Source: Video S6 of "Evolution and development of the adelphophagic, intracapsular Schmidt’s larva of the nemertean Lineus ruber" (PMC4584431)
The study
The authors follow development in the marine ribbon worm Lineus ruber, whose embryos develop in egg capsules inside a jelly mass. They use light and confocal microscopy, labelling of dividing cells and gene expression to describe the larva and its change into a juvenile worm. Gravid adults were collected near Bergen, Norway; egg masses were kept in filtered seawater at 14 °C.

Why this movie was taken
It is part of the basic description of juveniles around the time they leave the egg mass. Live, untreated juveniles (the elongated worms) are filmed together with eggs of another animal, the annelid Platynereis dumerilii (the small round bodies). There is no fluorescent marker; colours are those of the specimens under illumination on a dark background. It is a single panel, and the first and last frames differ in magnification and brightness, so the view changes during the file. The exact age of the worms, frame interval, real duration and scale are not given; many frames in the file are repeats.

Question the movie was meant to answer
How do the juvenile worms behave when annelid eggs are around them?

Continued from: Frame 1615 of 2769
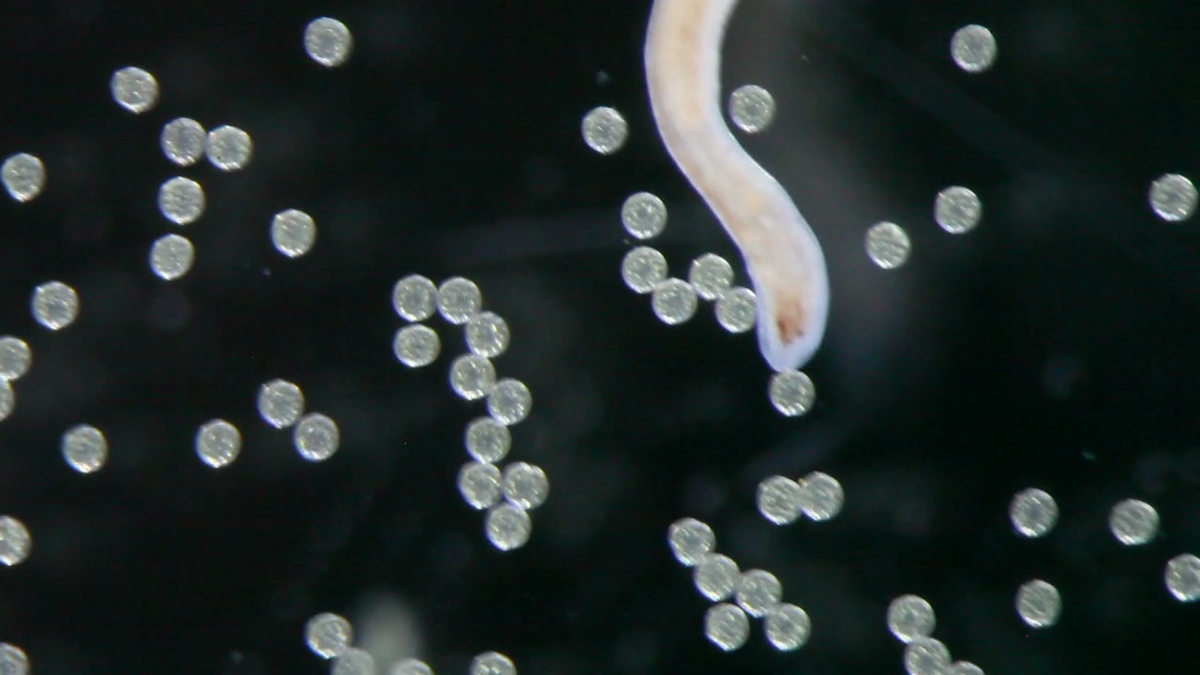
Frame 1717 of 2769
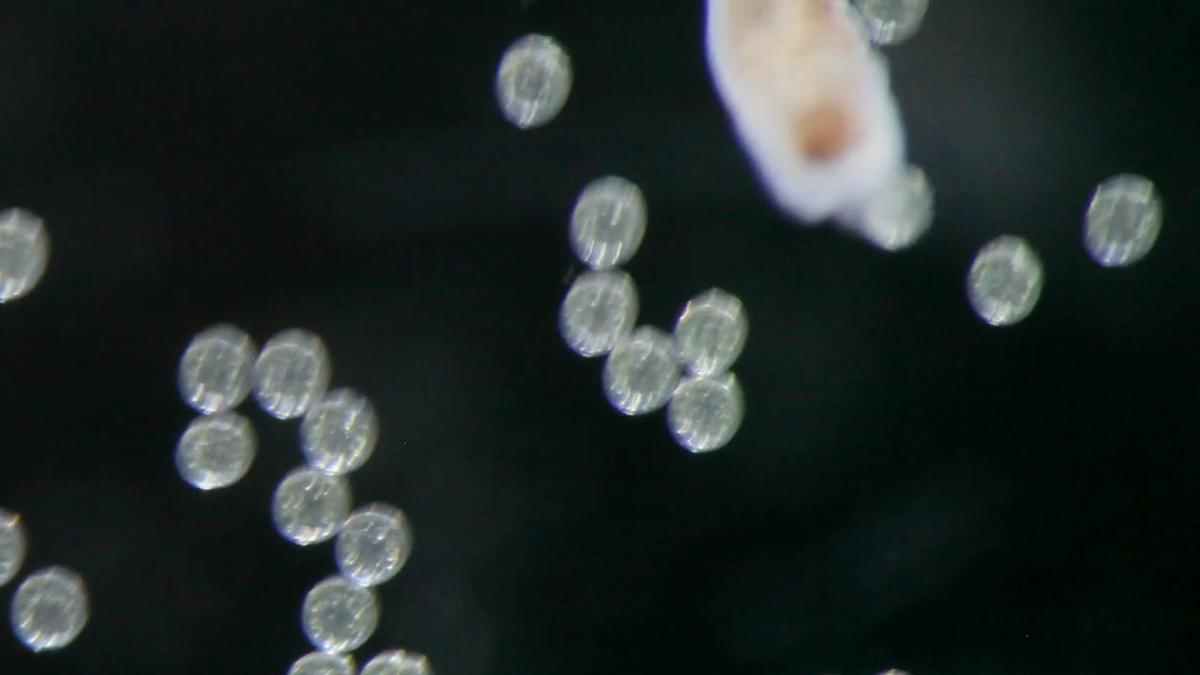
The juvenile strikes with its proboscis for the first time in the movie and drags the egg back. Soon after snout contact, a pale tube erupts from the head tip and loops around the egg, fitting eversion through the proboscis pore rather than the mouth. In nemerteans, muscle squeezes the fluid-filled chamber around the proboscis to turn it out. In *Lineus* it has no stylet, so coiling and probably sticky secretion hold the prey.

The head then shortens and broadens, with transverse folds behind it, as longitudinal muscle contracts. The egg is pulled back with it, moving several egg diameters relative to the distant eggs, so it is truly held. The tube later shortens into a stub, probably as its retractor muscle withdraws it, leaving the egg at the snout; blur hides whether the grip persists.

Earlier meals showed no proboscis, so it seems an optional capture tool, and the snout contact led to a strike rather than the expected wrap. Swallowing is not yet seen.

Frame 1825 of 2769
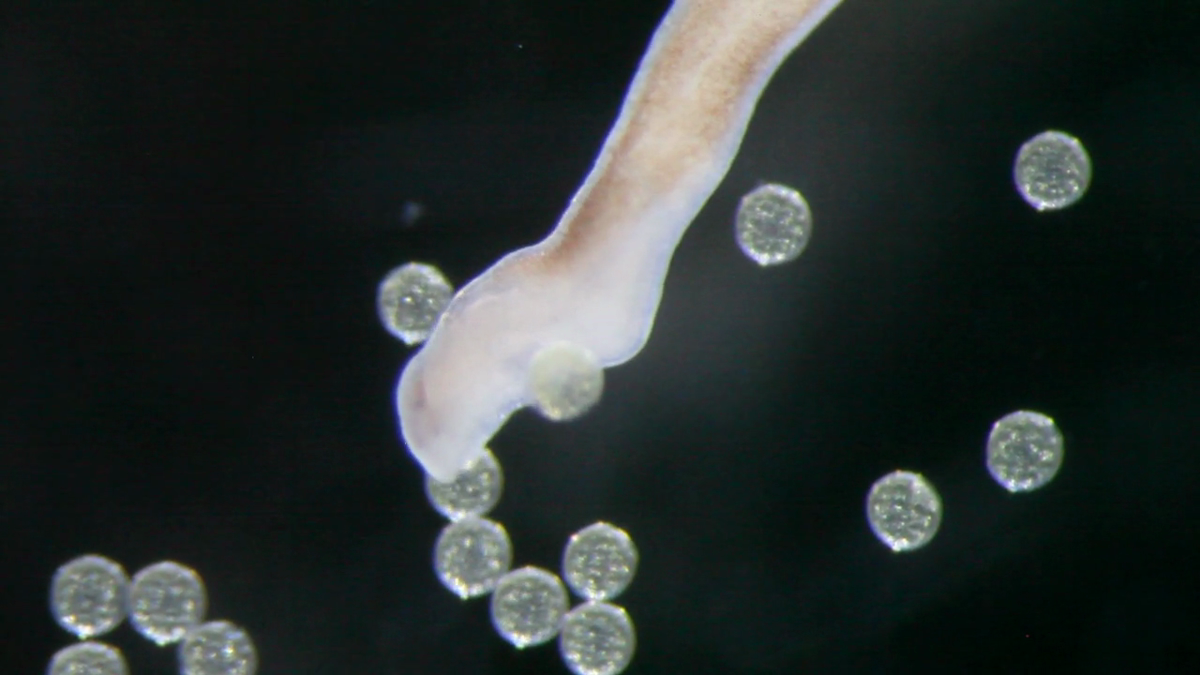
The juvenile transfers its proboscis-caught egg from the snout to the mouth, linking strike to feeding. The last pale stub at the snout disappears, fitting full proboscis withdrawal, while the head rolls until its pigment lies along the outer margin and the ventral side faces the egg. As the head slides forward, the egg passes back from snout to mouth region, yet also moves more than two egg diameters toward the worm relative to the other eggs. With no proboscis visible, mucus strands, ciliary currents or an unseen thread of proboscis may draw it.

The egg then lodges partly in front of the underside. It looks paler and smoother than its neighbours, which could simply come from the bright body behind it, and its whole outline is still visible, so engulfment is not yet shown. Late on, however, the body bulges just behind it and creases on the opposite side, as in earlier engulfments, suggesting that mouth-rim and local body-wall muscles are starting to work. Meanwhile the snout overlaps the nearest chain egg, nudging it slightly, with no second strike.

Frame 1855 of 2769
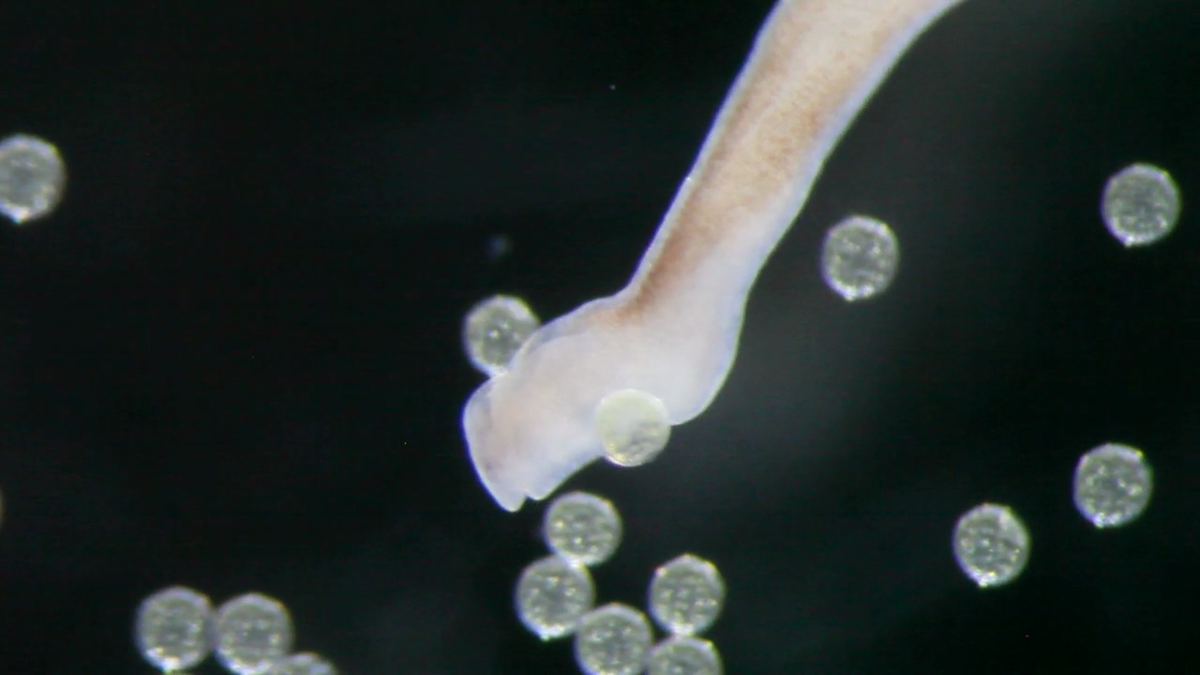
The juvenile keeps the proboscis-caught egg at its mouth without yet swallowing it. The swollen rear lip region stays pressed against the egg, and the opposite body crease sharpens as the head tilts back on the trunk. Dorsal longitudinal muscle probably contracts there, helping to gape the ventral mouth. The half of the egg lying over the body looks smooth and pale while its outer rim stays granular. A lip film could do this, but so could the bright tissue behind that half, and the nearly complete outline shows that little net inward movement has occurred.

Meanwhile the snout draws back from the chain egg and becomes blunter, fitting longitudinal muscle shortening. That egg shifts by a little under half its diameter away from the snout while staying against its chain neighbour, so it was pushed or rolled rather than captured. A small notch appears at the head tip late on, possibly the proboscis pore or a fold caused by contraction. No proboscis emerges.

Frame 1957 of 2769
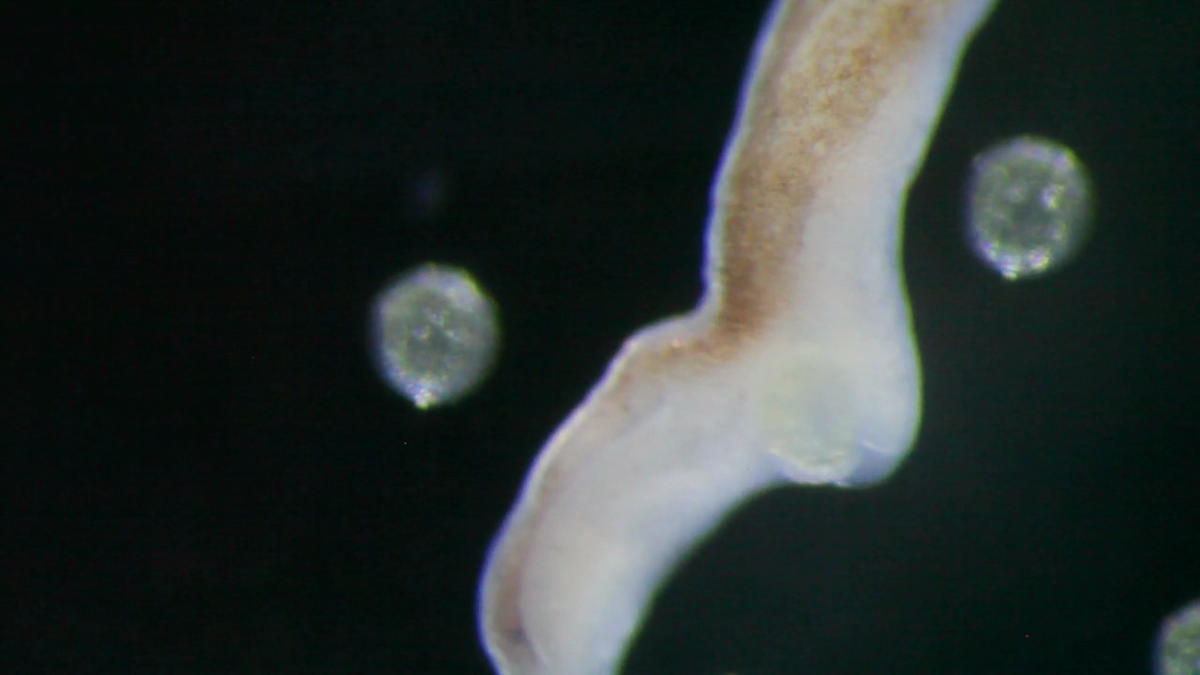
The juvenile now draws the proboscis-caught egg almost wholly into its mouth, ending the earlier stall. The egg first protrudes below the body with a granular outer rim. The rear lip region then swells around it until it lies within the body outline, a pale disc veiled by tissue, moving inward and rearward toward the opposite crease. Lip and body-wall muscles probably work the mouth over the egg, with foregut cilia or suction helping.

The head alternately lengthens, shortens and lengthens while rolling: the pigmented patch swings from the outer margin toward the middle and back. This fits shifting longitudinal and circular muscle activity, perhaps helping to seat the egg. Mid-roll, the egg looks fully internal, but that view is through the head wall with focus on its surface. When the head rolls back, a bright egg rim remains at the underside beside a small notch, probably the nearly closed mouth. The egg is therefore engulfed but not yet shown passing down the gut. No proboscis is visible, although the snout ends outside the closer view.

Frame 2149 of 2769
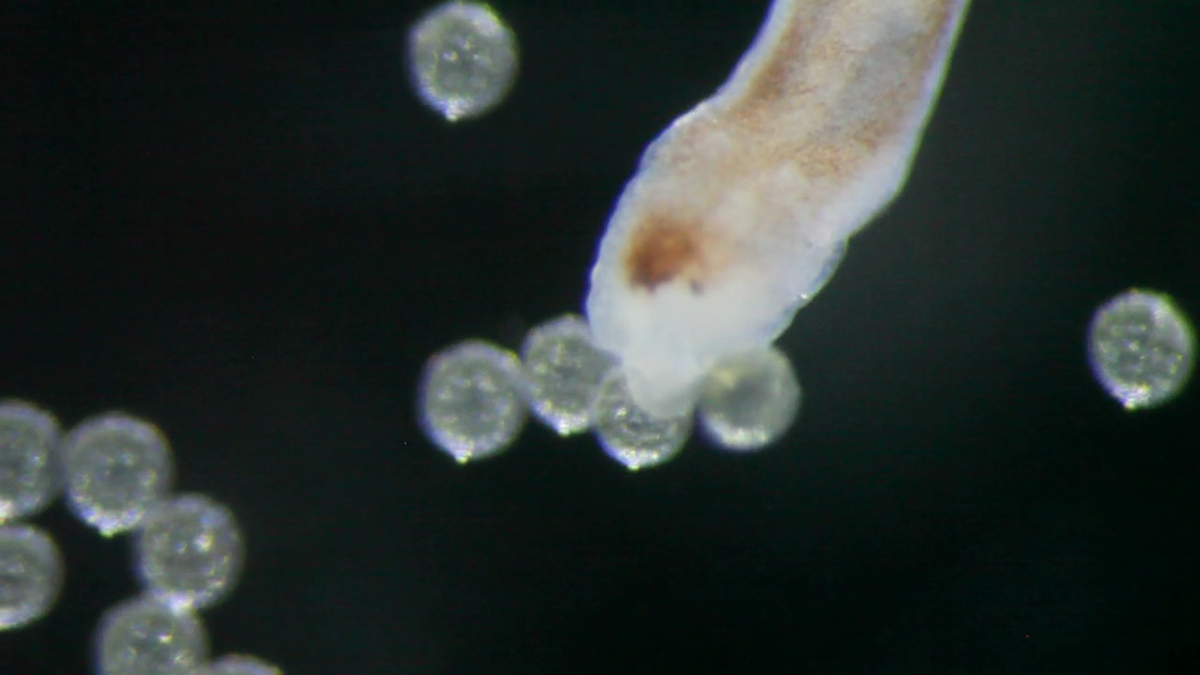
The juvenile finishes swallowing the proboscis-caught egg. Its bright rim vanishes from the underside as the body wall closes smoothly, and the faint yolk tint shifts inward and back by roughly one egg diameter before fading beneath the dorsal pigment. Mouth-rim closure and foregut transport probably carry it.

After a dissolve to a wider view, the same egg groups remain recognisable although the nearest chain has been rearranged, so this is probably the same animal a little later. Its snout pokes that chain; one touched egg blurs, probably lifted out of focus, and then settles back. The proboscis then erupts and loops around a different egg, the one at the end of the chain, so snout contact is again followed by a strike. As the head swings, shortens and wrinkles transversely, the looped egg travels about three egg diameters, then roughly two more toward the retreating head. Longitudinal muscle shortening probably provides the pull, while the retractor muscle reduces the proboscis to a blunt stub.

The looped egg can be followed throughout and ends beside the stub, slightly out of focus, so it is the captive. The egg beneath the stub belongs to the pushed chain. No swallowing is visible in this second capture.

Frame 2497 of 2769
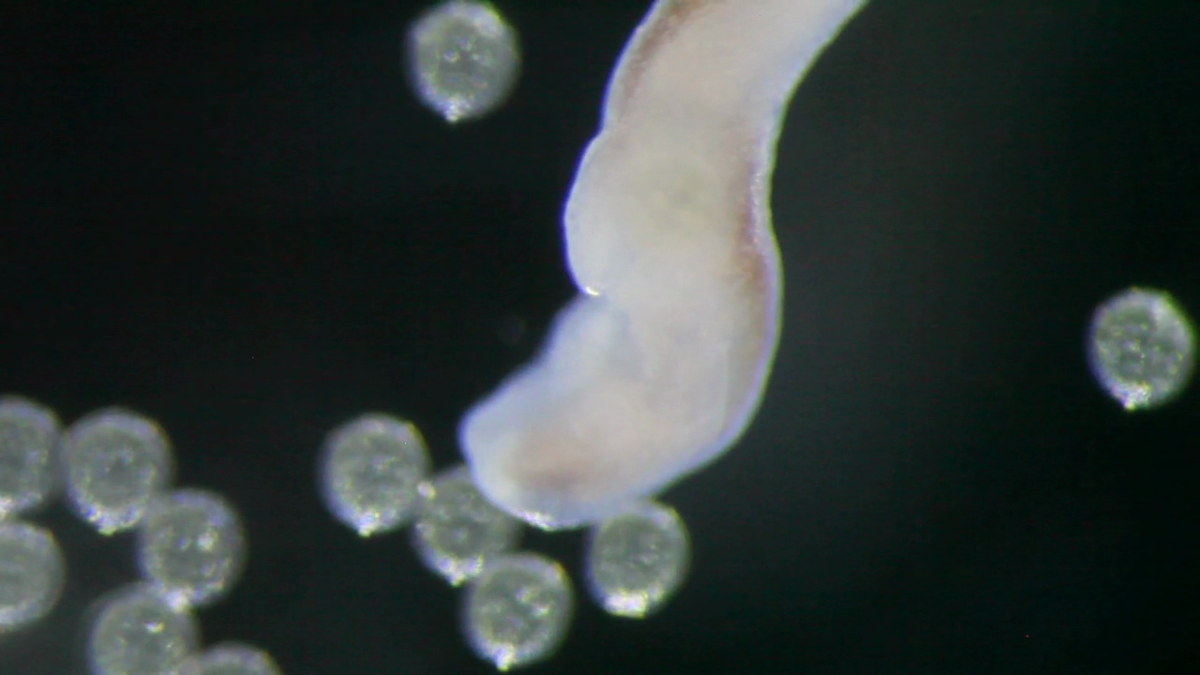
The juvenile completes a whole strike-to-swallow sequence in one continuous shot. The proboscis stub withdraws, leaving a small notch at the snout, probably the closing proboscis pore. The looped egg of the last note rides in front of the head to the mouth region. It lies against pale tissue, then stands out in profile as the head rolls its ventral side outward. With the proboscis gone, mucus or cilia probably carry it.

The egg then lodges in the ventral bend, still granular, and the mouth climbs over it, veiling its inner half. By the end it is a faint tinted disc behind a narrow notch, probably the closing mouth, beneath bulging body wall. This backs the reading of similar trunk patches as swallowed eggs. Lip and foregut muscle probably do the work, while dorsal pigment shifts to the outer curve.

Four neighbouring eggs are rearranged against the outer side of the head, apparently pushed but not captured.

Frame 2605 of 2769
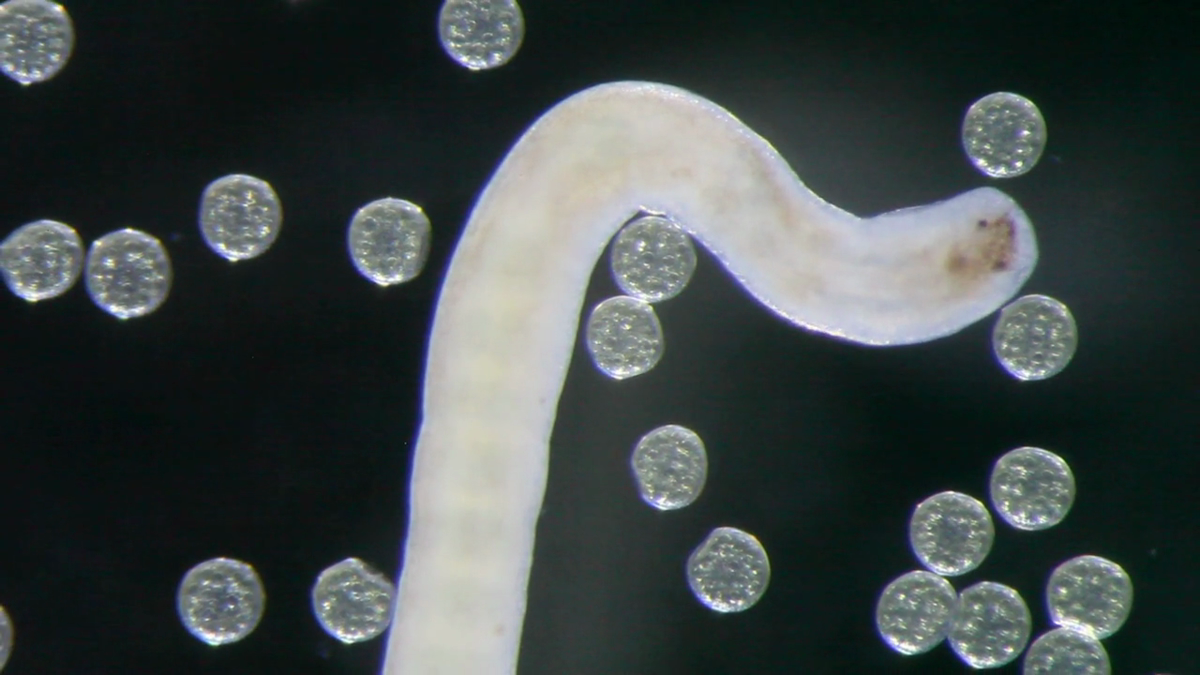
The juvenile carries the swallowed egg back along its gut and relaxes its feeding posture. The ventral notch and bulge disappear as the head straightens and lengthens, while dorsal pigment swings to the other margin, so the mouth has closed or rolled out of sight. The tinted disc stays visible and shifts rearward by about one egg diameter relative to a stationary distant egg. Body lengthening also adds to its distance from the snout, but foregut muscle and cilia probably help. As after the wrapped meals, this links an engulfed egg directly to a yolk-tinted trunk patch.

A second juvenile then glides in, pushing nearby eggs by up to about one diameter without a proboscis strike.

A dissolve brings another shot, perhaps of a different animal, with its head nearly still between eggs. Regular pale greenish bands in its trunk could be a row of swallowed eggs or gut pouches. An intact egg rests in its trunk bend, probably too far back to be at the mouth.

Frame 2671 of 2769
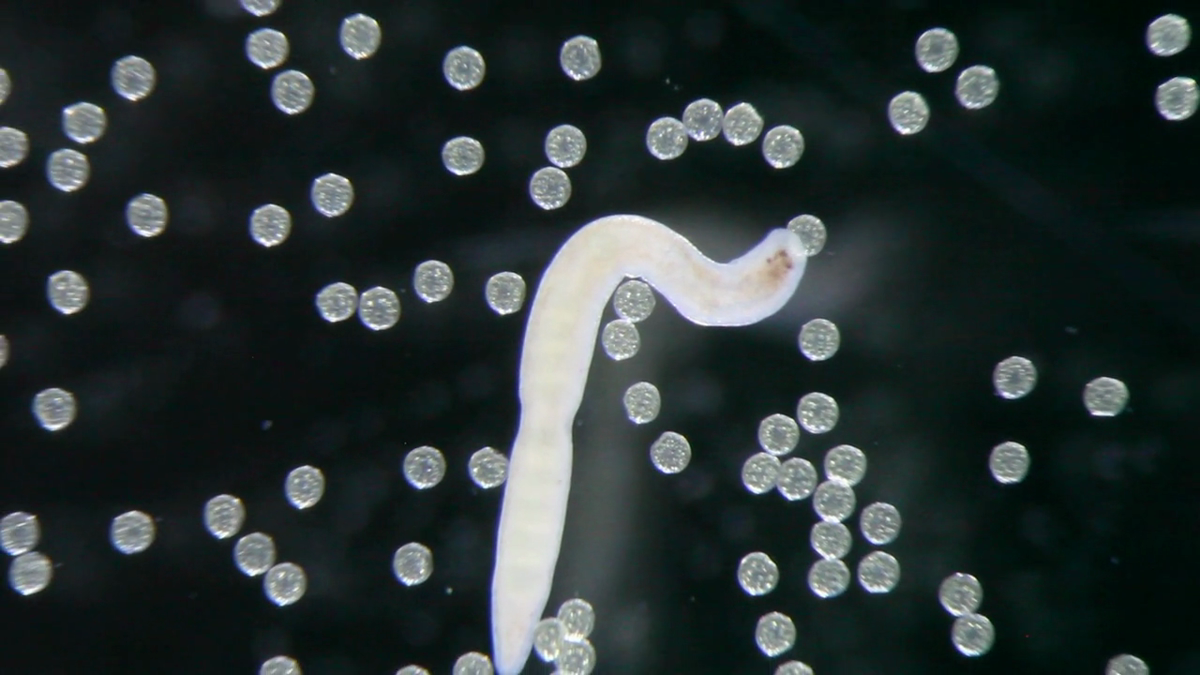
The juvenile returns to sampling, turning its head onto one egg while the rest of its body stays almost anchored. Early on the snout lies between two eggs; it then swings steadily away from one, opening a gap of roughly one egg diameter, until it overlaps the near edge of the other. Stronger longitudinal muscle contraction on the side facing that egg probably drives the turn, guided by touch or chemistry. The sampled egg keeps its distance from its neighbours once the zoom-out is allowed for, so it is touched or overlapped but not moved. No proboscis or wrap is visible.

The egg in the trunk bend also stays in place, supporting the view that it is not at the mouth. A slight waist forms in mid-trunk, probably local circular muscle contraction. The wider view shows the faint bands repeating regularly toward the tapered tail, which favours serial gut pouches over a row of swallowed eggs, without excluding the latter.

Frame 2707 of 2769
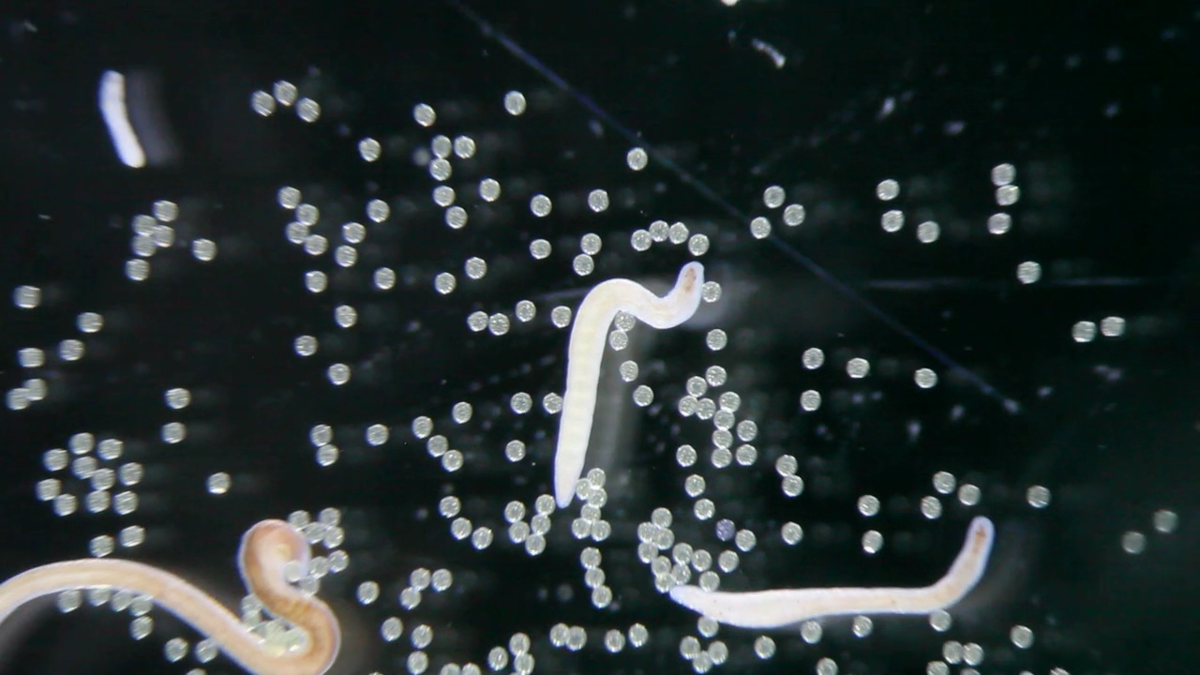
The juvenile leaves the egg it was sampling without wrapping or striking. Its head keeps sweeping in the same direction, so the egg comes out from under the snout to lie beside the head, and the snout now points almost at the next egg, the end of a short chain. Longitudinal muscle on the inner side of the bend probably keeps shortening. Because the turn carries on past the egg, it looks more like a searching sweep and weakens my reading that cues from that egg steered it. The sampled and trunk-bend eggs hold their spacing once the zoom-out is allowed for, and the trunk waist fades, probably as local circular muscle relaxes.

The wider field holds more worms. A larger, browner one, probably older, curls its front end among clustered eggs in a posture like the feeding wrap, but swallowing is not visible. Another pale worm lifts its pigmented head where no egg lies. Worms sharing these eggs are thus behaving differently, perhaps reflecting hunger, age or chance encounter.

